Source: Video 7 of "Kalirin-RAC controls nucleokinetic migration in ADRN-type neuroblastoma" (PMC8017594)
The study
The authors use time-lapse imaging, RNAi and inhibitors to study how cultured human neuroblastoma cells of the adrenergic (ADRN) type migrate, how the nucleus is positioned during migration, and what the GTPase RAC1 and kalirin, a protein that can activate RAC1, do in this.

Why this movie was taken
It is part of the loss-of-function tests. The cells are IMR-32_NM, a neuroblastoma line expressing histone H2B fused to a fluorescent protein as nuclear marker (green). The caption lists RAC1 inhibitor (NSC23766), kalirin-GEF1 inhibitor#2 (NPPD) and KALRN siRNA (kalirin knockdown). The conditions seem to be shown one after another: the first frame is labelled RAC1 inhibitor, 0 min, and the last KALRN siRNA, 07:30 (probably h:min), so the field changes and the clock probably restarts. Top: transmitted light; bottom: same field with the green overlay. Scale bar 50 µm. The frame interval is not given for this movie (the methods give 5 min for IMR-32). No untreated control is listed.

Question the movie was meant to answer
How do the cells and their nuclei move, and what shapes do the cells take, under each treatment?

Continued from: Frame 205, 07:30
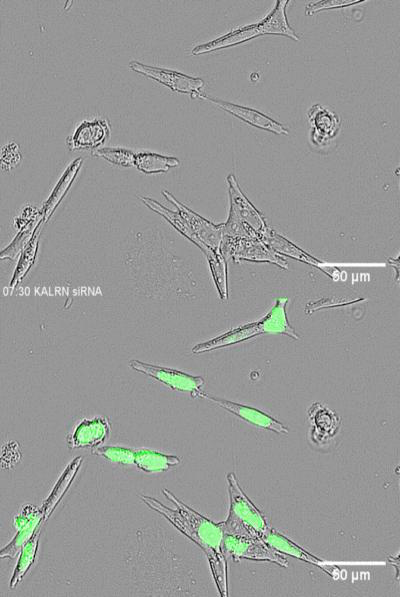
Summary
IMR-32 neuroblastoma cells migrate by extending processes, anchoring them, moving the H2B-marked nucleus and releasing one end. Contacts between cells add traction and stored tension.
- RAC1 inhibitor: one nucleus advanced about 35 µm between 20 and 35 min, then snapped back about 35 µm between 50 and 55 min when its front let go. Another spindle retreated more slowly after 160 min. A stretched chain recoiled between 275 and 280 min.
- NPPD: one nucleus snapped back about 40 µm between 25 and 30 min. Cells then rounded, respread and rebuilt links. By 170 min a bridge joined clump to cluster; it parted at 220–235 min, and the last links failed by 280 min.
- KALRN siRNA: the lower nucleus of the end-to-end pair moved about 40 µm outward by 01:40, returned by 04:20, and advanced nearly 40 µm outward again in the last hour.

Slow advances probably combine actin-based protrusion with actomyosin or motor forces on the nucleus. The fastest shifts follow anchor loss, so elastic recoil probably contributes. Similar behaviours recurred in all three cultures.

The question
The movie answers partly. It describes the behaviour under each treatment, but not what RAC1 or kalirin contributes. Under all three, cells form spindles, pronged or angular shapes and reversible round forms, and nuclei pause, jump, creep or slip back. Spindles with lengthwise nuclei appear at the start of each condition (0 min, 0 min, 00:00). The RAC1-inhibitor frames at 20–35 min and NPPD frames at 85–95 min show saltatory advance; siRNA frames from 06:30 to 07:30 show nearly continuous advance. A fan-shaped front at 120 min under NPPD shows that fairly broad protrusion was possible.

The study's other movies help. In an IMR-32_NM recording listed without treatment (Video 1), one marked nucleus also pauses, jumps and reverses: its 5-min steps have a median near 4 µm, a quarter are under 2 µm, and the largest is about 18 µm. Saltation and reversal are therefore not specific to treatment. In Video 5, cells beyond the dense spheroid edge are sparser under RAC1 inhibitor, RAC1 siRNA and both kalirin-GEF1 inhibitors than under vehicle, so these treatments may limit how many cells leave or how far they get rather than abolish the movement cycle. That is one field per condition. Here, no matched control, differing density, unknown time since drug addition and unmeasured inhibition or knockdown prevent attribution of any shape or rate to treatment.

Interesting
1. Sudden anchor loss can carry nuclei 20–40 µm within one frame interval (RAC1 inhibitor, 50–55 min; NPPD, 25–30 and 100–105 min). Some apparent nuclear migration may therefore be passive recoil. I am fairly confident about the release, less about the force. Laser-cutting tethers with and without blebbistatin, alongside traction force microscopy, would separate elastic from myosin-driven movement.

2. Cells often round before relocating and respreading (NPPD, 130–170 min; RAC1 inhibitor, recoiled cell at 55–105 min and left-hand cell by 210 min). Rounding may reset adhesion and polarity. The reversibility is clear; a reset function is a guess. Imaging paxillin, F-actin and a mitotic marker, then comparing directions before and after rounding in untreated cells, would test it.

3. The narrowing cell rotates and elongates its nucleus from crosswise to nearly lengthwise as it moves outward (NPPD, 255–275 min). Cytoskeletal linkage or cortical squeezing could do this. The rotation is seen in one cell, so its generality is uncertain. Disrupting LINC complexes, or confining cells on micropatterned lines, would distinguish these.

